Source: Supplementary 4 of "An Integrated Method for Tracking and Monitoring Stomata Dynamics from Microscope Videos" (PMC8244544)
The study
The authors build a system that films stomata on living wheat leaves with a portable microscope, follows chosen stomata by object tracking (KCF), and measures each opening with a neural network (semantic segmentation). The measure is the stomatal opening area (SOA), in pixels.

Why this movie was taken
It belongs to the drought test. Wheat (Yangmai 16) was grown hydroponically to the four-leaf stage; drought was imposed with 15% PEG 6000 in the nutrient solution. The latest fully expanded leaf was filmed while gas exchange was recorded on another such leaf (40 min in total). Single colour view, no fluorescent marker. Three stomata are boxed; the red patch is presumably the segmented opening and the number above each box its SOA (the paper does not explain the overlay). The printed clock runs from 14:46:36 to 14:58:08, about 11.5 min; when PEG was added relative to it is not stated. No scale bar. The caption says drought, but the clip is shorter than the 40 min recording.

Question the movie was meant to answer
How does the opening of individual stomata behave over time under drought stress, and do neighbouring stomata behave alike?

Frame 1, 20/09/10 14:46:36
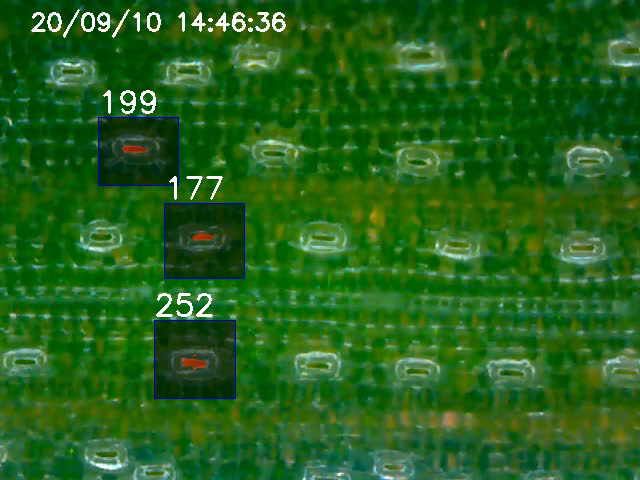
The epidermis of a living wheat leaf carries its stomata in files running parallel to the veins, each pore aligned with the leaf's long axis. In grasses, two dumbbell-shaped guard cells border the pore, flanked by two subsidiary cells; here the outlined complex around each slit is visible, but its four cells are not clearly resolved. From other work, guard cells open the pore by taking up potassium and anions, drawing in water and swelling at their bulbous ends, which pushes the stiff middle portions apart. Subsidiary cells exchange ions with them and yield space, making grass stomata fast. Open pores admit CO2 and lose water.

PEG around the roots lowers the water potential there, so less water reaches the leaf. Guard cells should then lose turgor, passively and through abscisic acid, which triggers anion and potassium efflux. The test is whether individual pores narrow, and whether neighbours do so together.

At this point the stomata are open: the tracked pores measure 199, 177 and 252 pixels, and most unboxed neighbours also show a dark slit. The tracked apertures already differ, though segmentation of such small pores contributes some of that spread. Because PEG timing is unknown, this is a starting reference, not necessarily an unstressed state.

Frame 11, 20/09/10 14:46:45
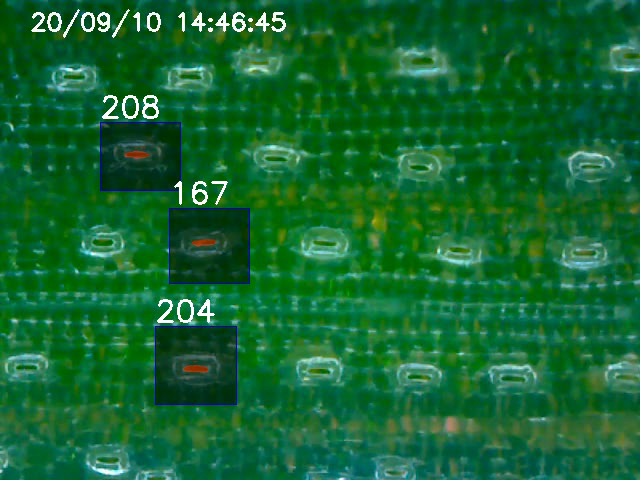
The guard cells are holding their turgor, and the pores stay open without a detectable change over these nine seconds. The lowest tracked stoma reads 204 instead of 252, but it read as high as 292 two seconds earlier, while its slit and the unboxed neighbours look much the same. Even in grasses, with subsidiary cells to speed the exchange, moving enough potassium, anions and water to change aperture usually takes minutes, so a swing this fast is probably segmentation error: the marked patch sometimes has ragged edges or spills past the slit onto the guard-cell border.

The upper and lower pores end nearly alike (208 and 204), but the lower read higher in most of the intervening frames, so a real difference in aperture is possible and not yet established. The middle pore has stayed lowest, at 164 to 182, and may truly be narrower. A drought response would need to appear as a sustained decline beyond this scatter; none is visible yet.

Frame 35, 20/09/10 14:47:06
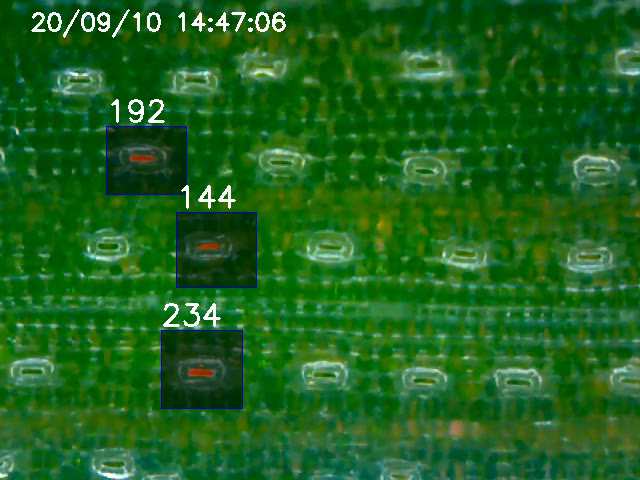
The guard cells still hold the pores open, and no shared closing response is clear over these 21 seconds. The tracked stomata do not move together: the upper swings between 173 and 230 and ends at 192; the middle ends at 144, its lowest reading so far, but was 165 two seconds earlier; the lower climbs unevenly from about 201 to 273, then reads 234. Unboxed neighbours keep similar slits. These swings remain close to the earlier scatter, and stray segmented specks plus a shift in image colour could contribute.

In other plants, a sudden rise in evaporative demand can briefly widen pores, because surrounding epidermal cells lose turgor and their back-pressure before guard cells deflate (PMC10875092). The lower pore's rise alone is too weak to claim that here.

The lower pore reads above the upper in most of these frames, so it may be genuinely wider, with the middle usually narrowest. Such differences in aperture between stomata are common on one leaf.

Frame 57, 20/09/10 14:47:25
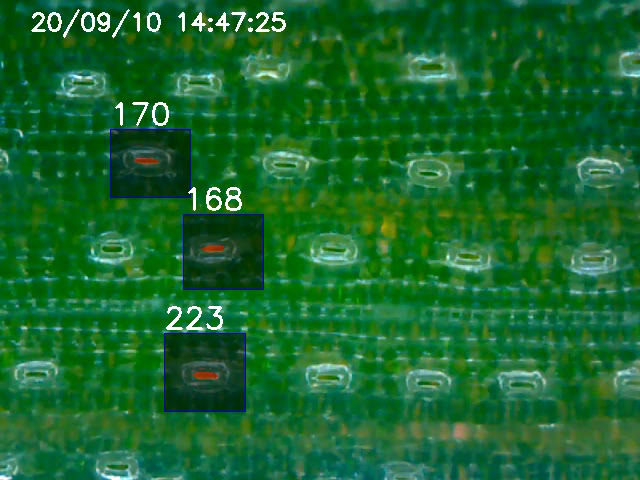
The guard cells are still keeping the pores open, though the upper stoma may be starting to narrow. Its reading drops from 212-215 to 158-173, returns to 193-196, and ends at 170; part of the higher readings comes from a stray patch beyond its slit. The middle pore's low of 144 was not the start of closure: it returns to 167-172, dips to 151, then reads 168. The lower pore peaks at 253, falls to 189, reaches 249 again and ends at 223, so the passive widening considered earlier gains no support. Unboxed neighbours stay open, a few with slightly thinner slits.

Most guard cells are therefore probably still near turgor balance, either because the root water deficit has not yet reached them strongly or because the leaf has already adjusted; the unknown PEG timing leaves both possible. A real early loss of turgor in some of them cannot be excluded, but a shift in image colour and sharpness early in the clip makes so small a change uncertain.

The lower stoma stays the widest of the three, supporting a real difference. The upper and middle now end alike (170 and 168) because the upper's reading has fallen.

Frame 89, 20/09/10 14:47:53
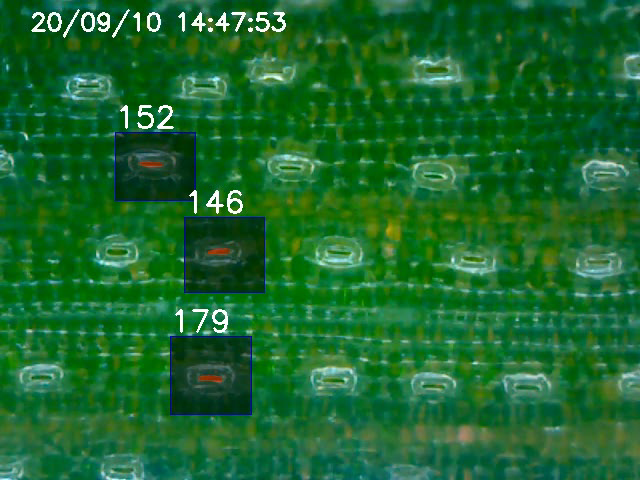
Some guard cells are probably beginning to lose turgor, the first hint of a shared decline, though all three tracked stomata stay open. The upper shows it best: it falls from 170 to about 141-146, apart from one stray-patch reading of 171, and ends at 152. The middle eases from 168-176 to 146-150. The lower shows no trend, moving between 195 and 233 before a single final 179. Most unboxed neighbours still have open slits, but several are thinner than at the start, down to about 60-70% of their dark width in two complexes of the next file beyond the upper stoma, while one neighbour beside the middle stoma is unchanged.

A small loss of guard-cell turgor would explain this, as less water reaches the leaf or as ions begin to leave; the movie cannot separate these. Blurring does not explain it well, since the surrounding epidermis stays at least as sharp. The middle has read 144 before and recovered, so true closure requires these lows to persist.

The earlier picture of balanced turgor now holds for only some of the stomata. The lower stoma still reads widest.

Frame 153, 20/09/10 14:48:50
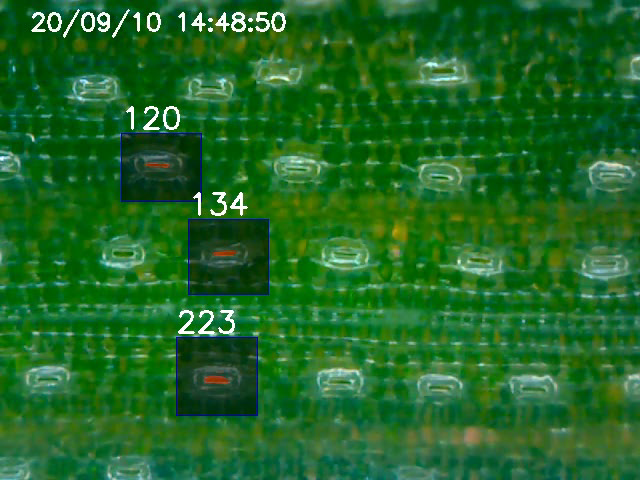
The guard cells of many stomata are losing turgor, and the upper tracked pore is narrowing together with most of its unboxed neighbours. Its opening falls from 152 to 105-120, the first run clearly below its earlier scatter, and the marked slit thins while keeping its length, as expected when the stiff middles of dumbbell guard cells draw together. Across the unboxed stomata the dark slit has thinned to roughly half its starting area, furthest in the next file beyond the upper stoma, at about a third.

The other two tracked stomata lag. The middle stays between 142 and 176 until its last few readings drop to 129-145, and the lower swings between 170 and 234 without trend. One neighbour beside the middle stoma also keeps nearly all of its slit, while the neighbour on its other side has already lost more than half.

The shared decline suspected earlier is therefore supported, but staggered; the epidermis stays sharp, so blurring is not the cause. A common water shortage can produce such uneven timing, because stomata differ in local water supply, ion-channel activity or sensitivity to abscisic acid; which applies here is a guess. The pores are only partly closed and could still reopen.

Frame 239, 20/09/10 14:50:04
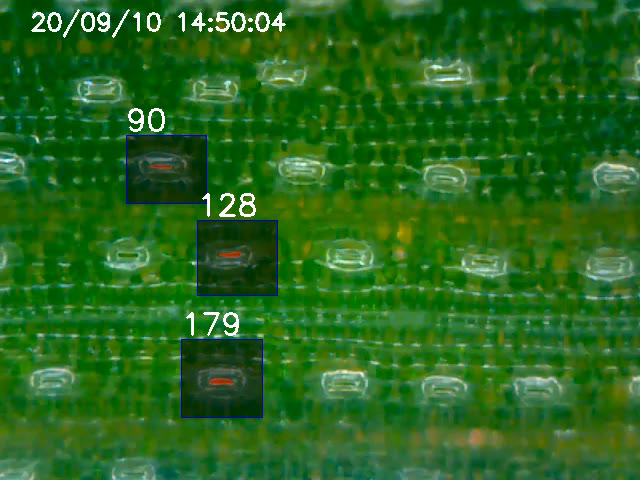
The guard cells keep losing turgor across most of the visible epidermis, so closing is now a sustained and widespread movement. The upper stoma falls from 120 to 85-93, under half its starting 199, as its marked slit thins to a line of nearly full length. Most unboxed neighbours have narrowed further, with their slits at about a quarter of the starting area in the middle of the range; several in the upper stoma's file and in the next file beyond it are almost shut.

The middle stoma follows more weakly, drifting from about 140-150 to 124-131, below its earlier range. The lower ranges from 166 to 231 and ends at 179, only the bottom of its previous scatter, although its nearest file-mates have lost half or more of their slits.

Timing and depth are therefore shared only loosely. Minutes-long narrowing fits potassium and anions leaving guard cells with water following; in maize, potassium is high in subsidiary cells when stomata are closed (PMC7343895). Passive water loss could also contribute. Closure is uneven even locally: one neighbour of the middle stoma still keeps a dark slit at about 60% of its starting area, while the neighbour on its other side has almost none.

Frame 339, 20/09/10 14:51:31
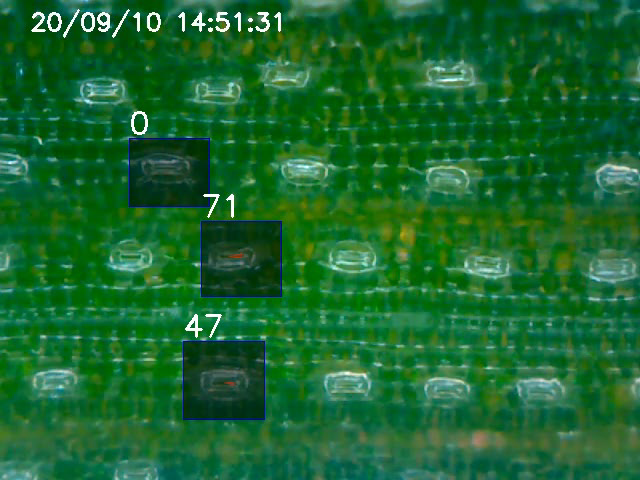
The guard cells of all three tracked stomata are now losing turgor, so the closing movement is shared, though staggered. The upper pore holds near 90 for several seconds, then drops to 0 within about 15 seconds and flickers between 0 and 49. So thin a slit probably slips below detection rather than shutting suddenly, and it is nearly closed, though not proven sealed. The middle pore narrows from 128 to 71, with a brief rebound to about 113.

The lower recovers to about 200-212 before its own decline starts, so its earlier dip was not the start of closure. It then falls to 118-166 for about half a minute and ends swinging between 47 and 138, so the final 47 is one low reading in a noisy decline lasting about a minute.

Most unboxed neighbours no longer show a dark slit, including the lower stoma's adjacent file-mates on one side, which narrowed before it did. Each complex therefore seems to begin net ion and water loss at its own time, perhaps reflecting local water supply or abscisic acid sensitivity. The middle stoma's slow neighbour keeps about half of its slit. Closure saves water while restricting CO2 entry.

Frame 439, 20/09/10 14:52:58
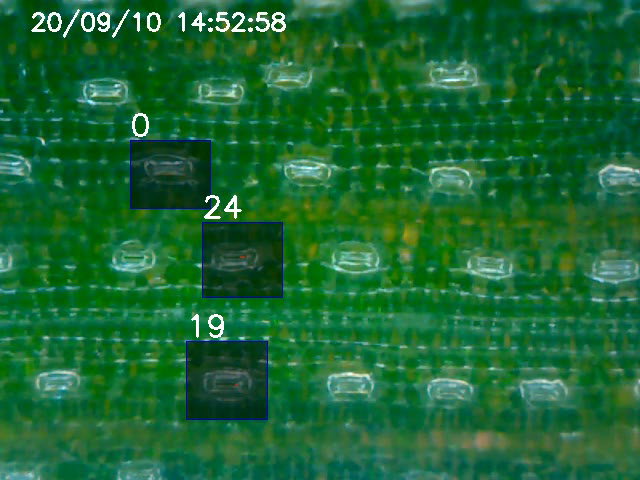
The guard cells of the tracked stomata keep deflating, and all three pores now converge on near-closure despite starting at different times. The middle pore narrows most smoothly, from 71 through about 50 to 24. The lower first jumps back to 121, and still reads 99 some twenty seconds later, then declines through 35-60 to roughly 15-40 and ends at 19. Its earlier 47 was therefore an underestimate from patchy detection, and its closure is a noisy decline over a couple of minutes rather than an abrupt collapse. The upper reads 0 throughout, with no sign of reopening.

Slowing toward the end is plausible as guard-cell turgor approaches that of the surrounding cells and the driving force for further ion and water loss shrinks, but near the detection limit the numbers cannot establish this. The remaining marked patches are short fragments near one end of each pore; because dumbbell guard cells move together along most of the pore, these probably reflect incomplete detection rather than closure from one end.

The middle stoma's slow unboxed neighbour still shows a thin dark slit, so closure remains uneven locally. Sustained low readings argue against a brief oscillation, though not against later reopening.

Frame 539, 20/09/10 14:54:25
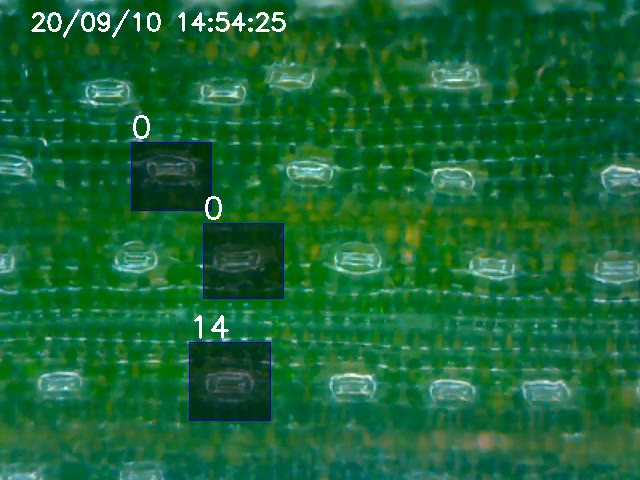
The middle stoma's guard cells complete their visible closing movement: the pore fluctuates around 20-40, with a high of 43, then flickers between 0 and about 20 and finally settles at 0. The upper remains at 0. The lower moves between 0 and 33, reads near 0 for about half a minute, then returns to 6-23. This late patch is a short fragment still lying at one end of the pore, so a hairline opening may persist there, but it is not evidence of reopening. All three are now at or near closure, and zero means no detectable opening rather than a perfect seal.

The middle stoma's slow unboxed neighbour has also lost most of its dark slit. The local unevenness seen earlier was therefore a difference in timing rather than a failure to respond.

The outlines of the complexes barely change while the pores disappear. This would fit subsidiary cells filling the space yielded by deflating guard cells, as known in grasses, though the individual cells are not resolved here. With no reopening, the guard cells probably remain at low turgor, limiting water loss and CO2 uptake.

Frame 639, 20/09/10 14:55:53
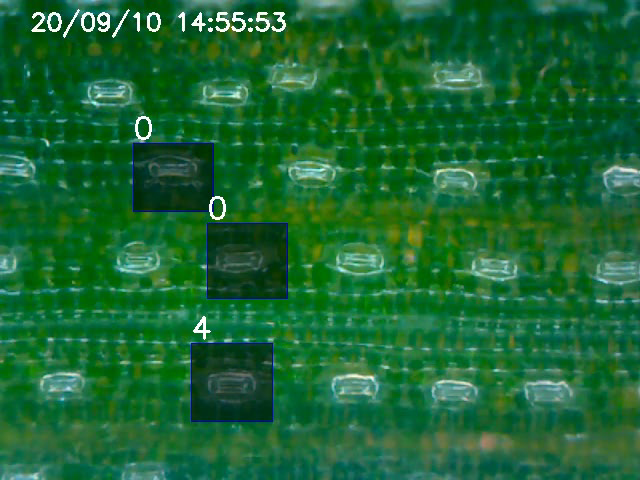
The guard cells of all three tracked stomata stay deflated, with no reopening over these 88 seconds. The upper and middle pores read 0 apart from one isolated 4 each, and the lower fades from 6-16 to mostly 0 within about half a minute, ending at 4. That is at the detection limit, so the lower pore has effectively joined the others as the last of the three to lose its visible opening. Unboxed neighbours likewise show pale, closely set guard-cell borders rather than the wide dark slits seen at the start.

The stomata therefore seem to share an endpoint while differing in timing by several minutes. Holding this state probably needs little further ion loss. In other work, abscisic acid also restrains the light-activated proton pump whose activity drives potassium uptake (PMC12290280), which would oppose reopening, but this is not visible here.

Drought explains sustained closure well, but with no unstressed control in this clip, a response to light or handling cannot be excluded.

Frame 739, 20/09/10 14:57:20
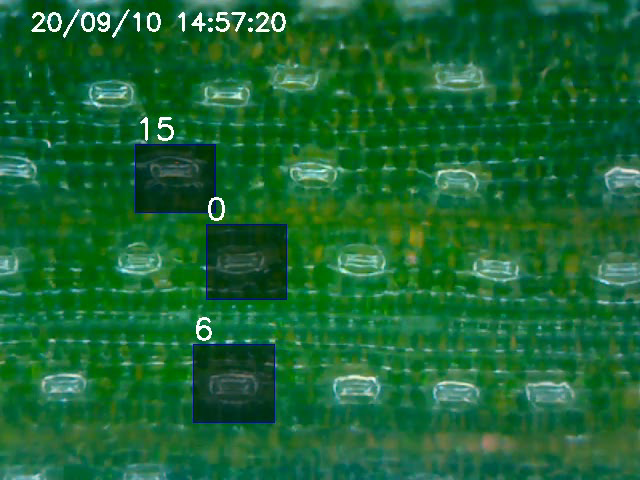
The guard cells keep all three tracked pores at or near closure, with no sustained reopening in these 87 seconds. The middle pore reads 0 apart from a single 2. The lower reads 0 at first, then gives faint readings almost continuously, up to 23, and the upper gives a few late ones, up to 18. These do not mean that water is returning to the guard cells: the marked patches have shifted off the pore to the outer border of each complex, where brightness or shading is probably being mistaken for an opening. The unboxed neighbours also keep their narrowed appearance.

The lower pore's last detections within the pore itself belong to the previous minutes, so its closing movement looks complete as far as the image can resolve; a hairline opening below that limit remains possible in any of the three.

The guard cells have now stayed in this state for several minutes, which suggests that net potassium and water uptake has not resumed. Even a closed leaf loses some water through its cuticle, so closure slows drying rather than stopping it.

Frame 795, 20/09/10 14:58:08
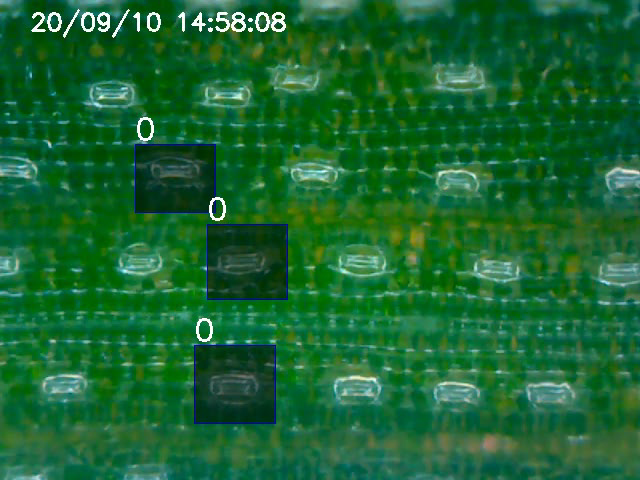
The guard cells end the clip still deflated, with all three tracked pores reading 0 and no sustained reopening over these last 48 seconds. The upper stoma's flickers, up to 31, and the lower's, up to 21, do not indicate returning turgor: in both, the marked patch lies toward the outer border of the complex rather than along the pore. The middle reaches 13 only briefly.

Over the clip, these neighbours reach a similar near-closed state by different courses. The upper narrows first, reaching half of its early opening about three minutes into the clip. The middle and lower reach half about a minute and a half later, within some ten seconds of each other, the middle by an earlier, slower decline and the lower by a later, quicker one. Each main closing movement takes roughly two to three minutes. The upper was not the earliest on the leaf, since several unboxed neighbours narrowed before it.

A shared leaf water deficit, read through local differences in water supply or abscisic acid sensitivity, probably explains this, although the movie measures neither. Without a control or known PEG timing, drought remains the likely cause, not a proven one.

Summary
Wheat stomata balance CO2 uptake against water loss by changing guard-cell turgor. From other work, guard cells close the pore when potassium and anions leave them and water follows, and in grasses flanking subsidiary cells exchange these ions with them (PMC7343895). Here the cells of each complex are not clearly resolved, so the mechanism is inferred from pore area.

At 14:46:36 the three tracked pores were open (199, 177 and 252). From about 14:47:30 the upper one and several unboxed neighbours began to narrow, and by 14:48:50 the unboxed slits had lost roughly half their dark area. At 14:50:04 the upper read 90, the middle 128 and the lower 179. The upper fell below detection by about 14:50:30. The middle and lower reached half of their early opening within seconds of each other, near 14:51:15. The middle settled at 0 by about 14:54, and the lower's last patches within the pore faded by about 14:55. All read 0 at 14:58:08, with no sustained reopening; later faint readings in the upper and lower complexes came from their outer borders. Zero means no detectable opening, not a proven seal.

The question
The movie answers this partly. It shows clearly that individual stomata went from open (14:46:36) to near-closed (14:54:25, 14:58:08) within minutes and stayed so. Neighbours shared the endpoint but not the timing: half-closure of the visible stomata was spread over about three and a half minutes, and the upper tracked stoma, first of the three, was preceded by several unboxed ones. Closure therefore extends across the visible epidermis, and most individual movements took a few minutes. Drought is the likely cause but is not isolated here, because PEG timing is unknown and the clip has no unstressed control. In the companion chilling movie, tracked wheat pores also go to near 0, over about 20 minutes, so sustained closure alone does not identify drought. Small pores and ragged segmentation make fine timing and final apertures uncertain.

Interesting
Close neighbours differed as much as distant ones. At 14:50:04 the lower stoma was still open while its file-mates were narrower, and of the middle stoma's two adjacent neighbours one kept about 60% of its slit and the other almost none. Closing also tended to come earlier in the upper stoma's file and the next file beyond it. In broad bean, too, close pores vary considerably and differences grow with distance (PMC7332885). Local water supply or abscisic acid sensitivity could explain this. Confidence is moderate for the local differences and low for the trend across files; segmenting every stoma on several leaves and mapping closing times against veins would test it.

The epidermis did not visibly shrink as pores closed: spacing between stomata stayed within about 1-2%. Guard cells may therefore have responded before large tissue water loss. Confidence is low to moderate, since small turgor changes would not show. Pressure-probe or leaf water-potential measurements, with abscisic acid-deficient plants, could separate active from passive closure.

The leaf drifted fastest early, with over a quarter of its total movement in the first 35 seconds, then slowed, as if settling after mounting. Handling or lamp light might thus contribute to closure. Confidence is low; filming identically mounted leaves without PEG, and PEG-treated leaves after a settling period, would test this.

